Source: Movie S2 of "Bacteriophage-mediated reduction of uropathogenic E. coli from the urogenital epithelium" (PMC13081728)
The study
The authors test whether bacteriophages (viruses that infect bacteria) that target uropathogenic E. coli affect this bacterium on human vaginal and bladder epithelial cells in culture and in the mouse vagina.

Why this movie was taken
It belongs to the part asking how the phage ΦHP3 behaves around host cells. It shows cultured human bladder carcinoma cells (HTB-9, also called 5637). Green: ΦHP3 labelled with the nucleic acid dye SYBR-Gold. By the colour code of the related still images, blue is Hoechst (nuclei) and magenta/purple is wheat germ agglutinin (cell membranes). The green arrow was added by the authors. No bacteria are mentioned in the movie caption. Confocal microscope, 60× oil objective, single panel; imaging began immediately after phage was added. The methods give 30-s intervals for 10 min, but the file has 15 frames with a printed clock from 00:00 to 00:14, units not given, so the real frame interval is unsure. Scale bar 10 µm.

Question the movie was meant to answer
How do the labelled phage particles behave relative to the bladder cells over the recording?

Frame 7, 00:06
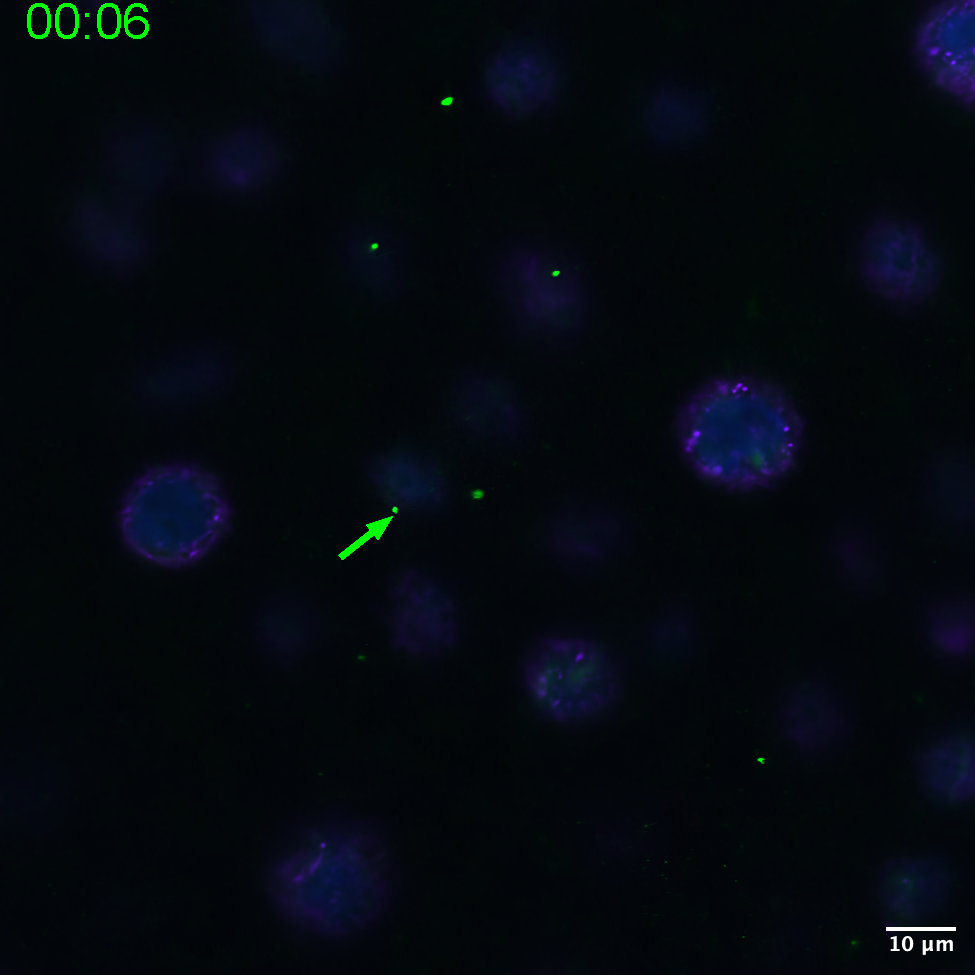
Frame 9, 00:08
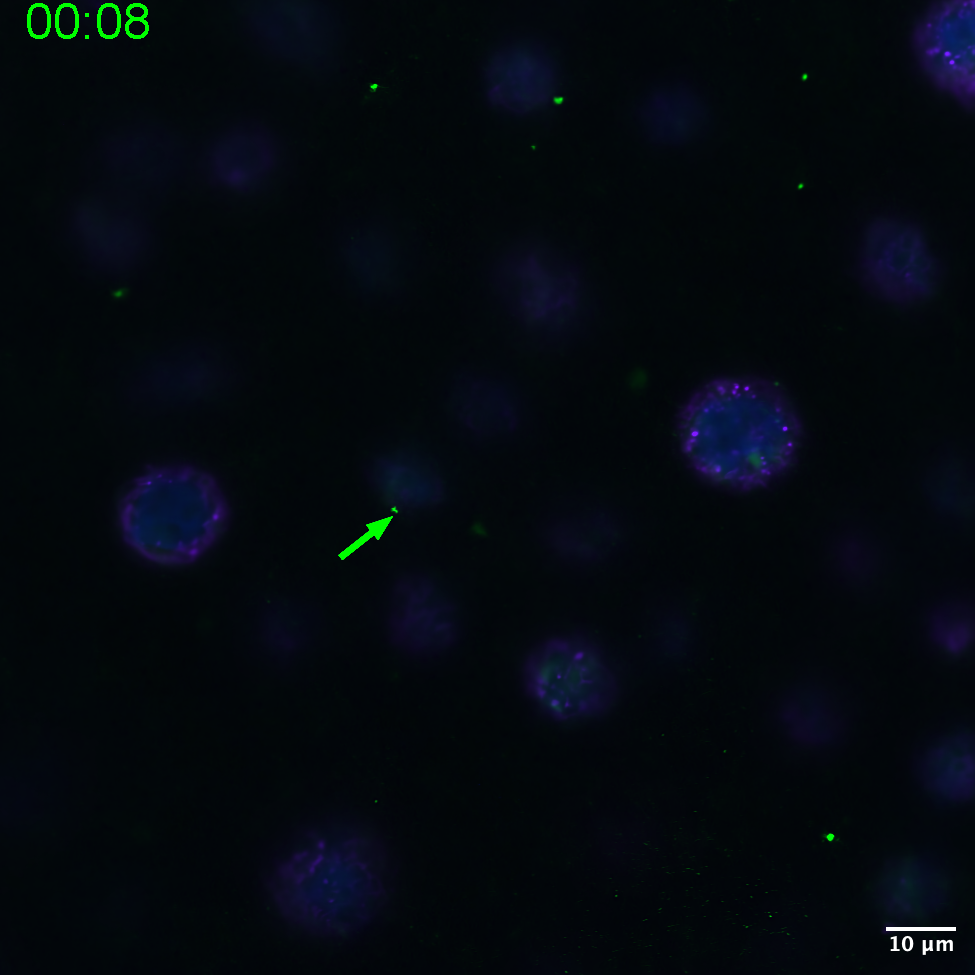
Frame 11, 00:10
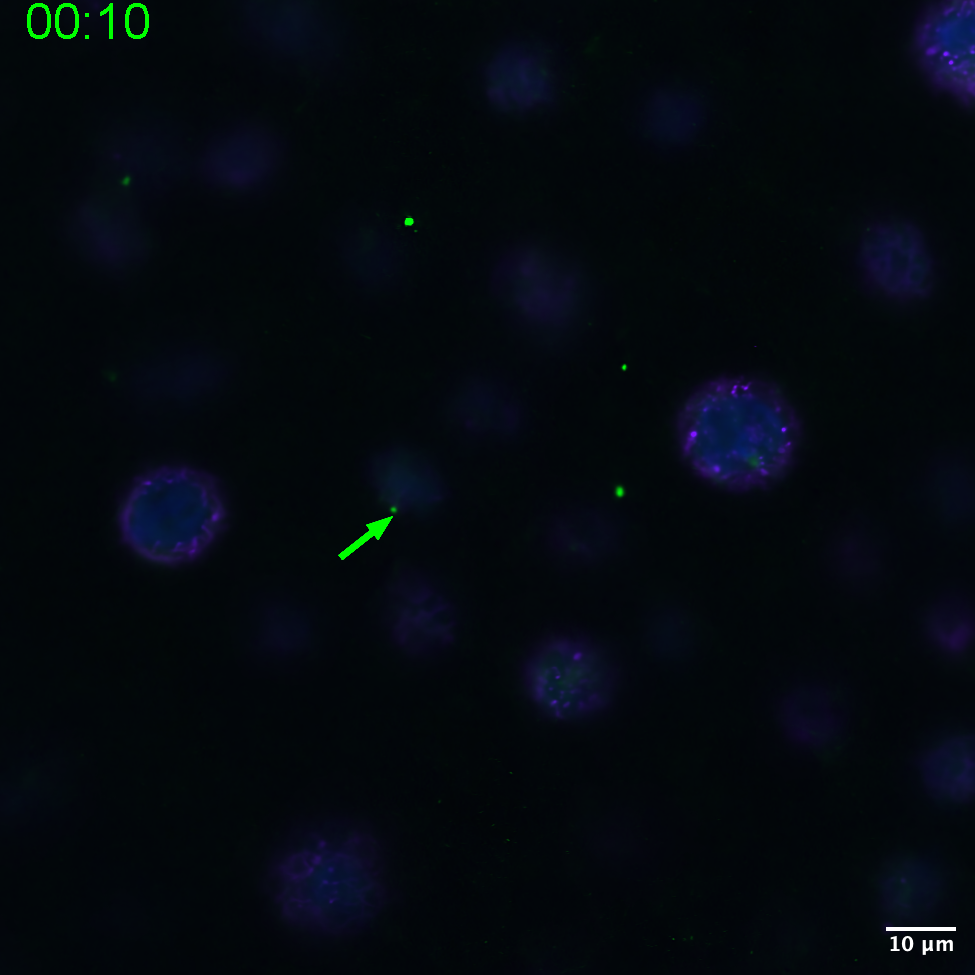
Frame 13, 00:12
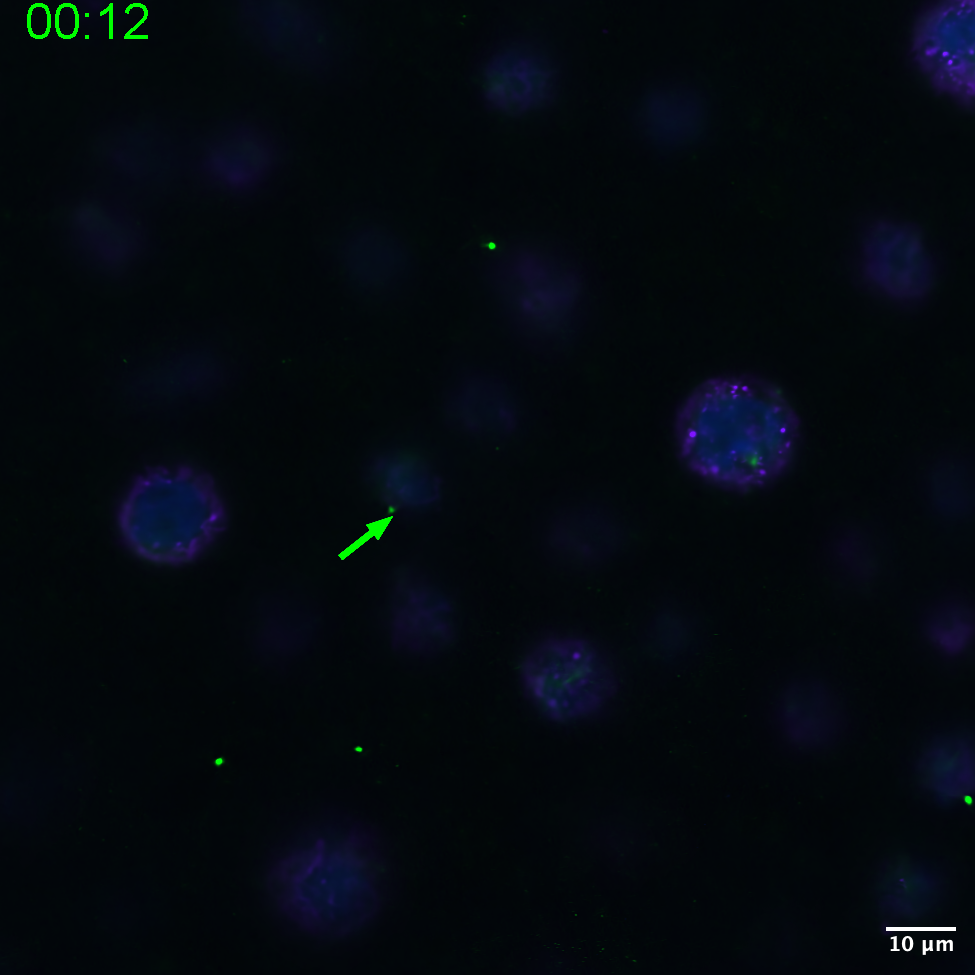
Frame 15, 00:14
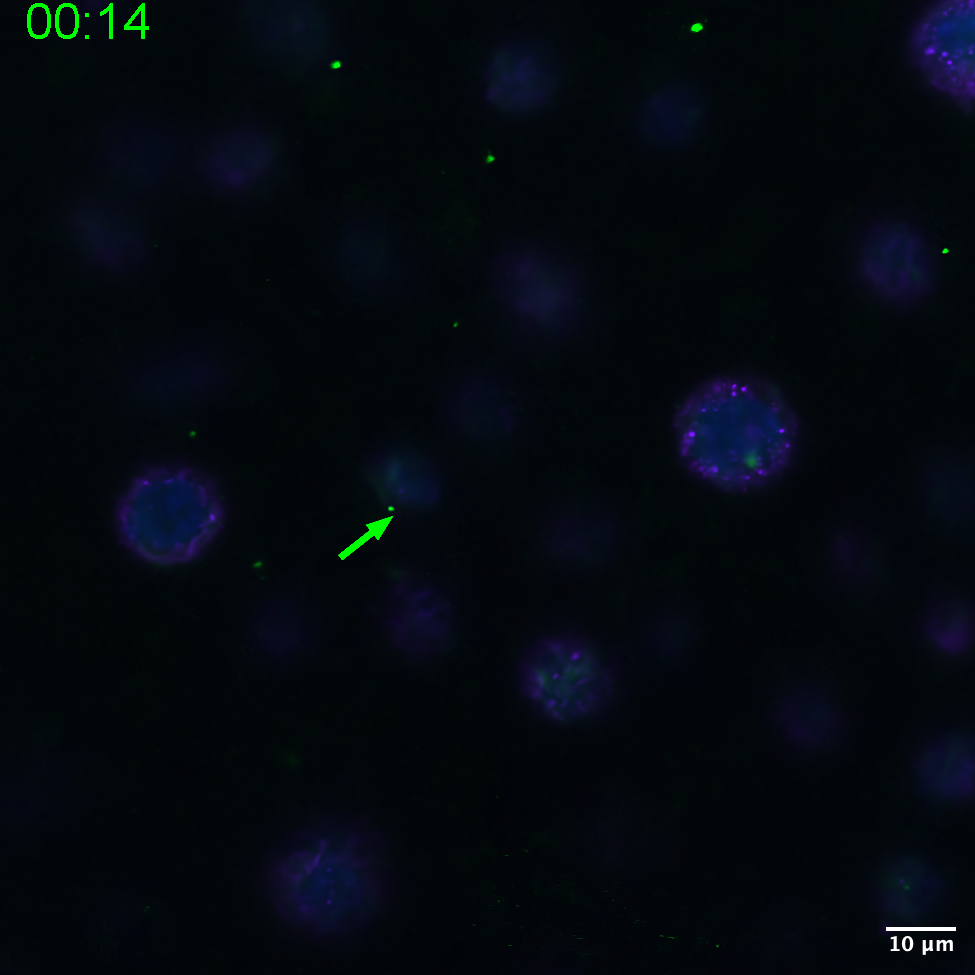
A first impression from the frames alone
One free phage particle may be followable over five frames, contrary to the notes' picture of near-complete turnover. Seen: at 00:10 a bright particle lies in the upper middle of the field. At 00:11 a blurred disc lies about 4 µm from it, and single sharp particles follow at 00:12, 00:13 and 00:14, each roughly 6-9 µm from the previous position by eye. With only about four bright particles per frame, a neighbour this close should occur by chance about once in twenty tries, so four links in a row are unlikely even after choosing the best chain. Inference: one particle or clump may wander, defocus once and return, so part of the free pool stays near the plane longer than the notes say. Identity is not proven, and the chain was picked after the fact.

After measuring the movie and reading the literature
One floating bright dot may be briefly followable
In one movie, one floating bright dot labelled as virus can plausibly be followed for four, perhaps five, frames, more than shuffled frames usually give, but brightness does not confirm the last step, most dots vanish between frames, and whether the dot is a virus, a clump or dye is untested.

First, what speaks against the claim. Following one particle needs brightness, distance and time to agree, and only distance does. Near pairs are no more alike in brightness than distant pairs (p=0.74), the five-frame chain is ordinary in brightness (p=0.37), nothing exceeds chance at lags two to four, and the chain vanishes if links must be 8 µm or less. True time stamps, unsaturated data, z-stacks and a dye-only control are not available.

What is seen is as the first reader described. Spots lie at the stated places in frames 11-15, with steps of 4.4, 8.6, 6.0 and 9.3 µm. Frame 12 is a blurred two-lobed disc between sharp, saturated neighbours; frame 15 is dimmer. Drift is 1.1 µm over the whole movie.

The distance test supports a link. Shuffled frame order gives a five-frame chain with links up to 9.5 µm in 0.1-0.35% of trials at four of five cut-offs; corrected for choosing the length, p is 0.007. The first four spots are also alike in brightness (p=0.024, post hoc). So one chain in one movie is plausibly one object for four frames, less surely for five.

For the pool, 11 of 50 free spots have a successor within 10 µm, 3.9 by chance, and 39 of 50 do not. Outside the chain there are 7 pairs against 3.0 (p=0.010); without a possibly stuck particle and a pair over a faint cell, 5 against 2.6 (p=0.084), though 3 against 0.7 within 5 µm (p=0.014). High turnover therefore stands; only "complete" is doubtful. Movie S1 has 0 near pairs but just 0-2 free spots per frame, so it cannot decide.

The cause is untested. If frames are 30 s apart as stated, free T4-like diffusion (2.6-3.4 µm²/s) predicts about 3-6 near pairs, not 11, and the chain's steps imply a sphere of about 1-1.5 µm: a clump of phage, or dye colloid, which SYBR dyes can form. If the true interval were near one second, single phages in a thin optical section would fit the lag-1 count. No simple model fits lag 1 and lag 2 together.

The paper uses Movie S2 only for binding; its text by keyword, captions, Figs 2-4 and S1 report no free-particle motion or clumping. Tracking of free labelled phage (PMC12889154) and phage clumping (PMC5404661, PMC2222632) are known. What remains is a small caution about counting bright dots as single phages.

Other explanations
1. Chance linking of different particles for at least one link, about 40%. For: chain chosen after the fact, no excess at <=8 µm links or lag 2, brightness tests negative, pool excess outside the chain weak after removing two doubtful pairs (5 against 2.6, p=0.084). Against: shuffle p 0.001-0.007 for the chain.
2. Single phages with a shorter true interval, about 10%. For: clock has no units; 10^8 PFU in about 0.5 mL is about 4 per µm of depth in this field (arithmetic from Methods), near the 3.6 seen; a thin slab (half-depth 0.7 µm) with D*dt 4 gives 11.7 pairs against 11 seen. Against: Methods and caption say 30 s; thicker slabs (1-3 µm) with D*dt 3 give 18-36.
3. Dye colloid instead of phage: cannot be separated from phage clumps. For: SYBR Green I forms fluorescent particles in buffer; SYBR Gold S11494 emulsified with surfactant fluoresced without DNA. Against: washed on a 100-kDa filter; no dye-only control shown.
4. Drift, flow or repeated frames: not supported (steps lack a common direction, positions).

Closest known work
Nearest, opened: PMC12889154 tracks free dye-labelled T4 with Brownian motion, D 2.56 µm²/s; same idea (following free labelled phage), but true fast tracking with bacterial hosts and single phages. PMC5404661 (opened): T4 clumps of 20-100 virions, about 0.5 µm, in low salt; single T4 D 3.40 µm²/s. PMC2222632 (opened): phage 0305φ8-36 aggregates, >1 µm known, seen by fluorescence microscopy, in gels. PMC6549941 (opened): SYBR dye colloid mistaken for virions. PMC11686143 (opened): stressed phage stocks show >1 µm particles. PMC6848219 (opened): model of T4 diffusion in mucus. Left as new: only one possible slow particle in a ΦHP3 preparation over bladder cells.

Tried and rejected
Against the reading: links <=8 µm (longest chain 2); three-frame bottleneck p=0.20, six- and seven-frame chains p=0.61 and 0.35; lags 2-4 no excess; pair brightness p=0.74 and five-frame brightness p=0.37; pool without chain, stuck and over-cell pairs p=0.084 at 10 µm and 0.16 at 12 µm; Movie S1 0 pairs; no Brownian slab fits lag 1 and lag 2 together; a thin slab with single-phage-like D*dt fits lag 1. Method faults: the a check background-subtracted sum for f12 (2377) is unreliable because the disc fills the box, so a check is used; the first arrowed-spot size included the arrow, replaced by 15-26 px above a fixed level, saturated. Uniform random null gives smaller p than the shuffle. Drift and duplicates rejected. Positive control for the chain finder: simulated diffusing particles at low D*dt give chains of 5 or more in most runs.

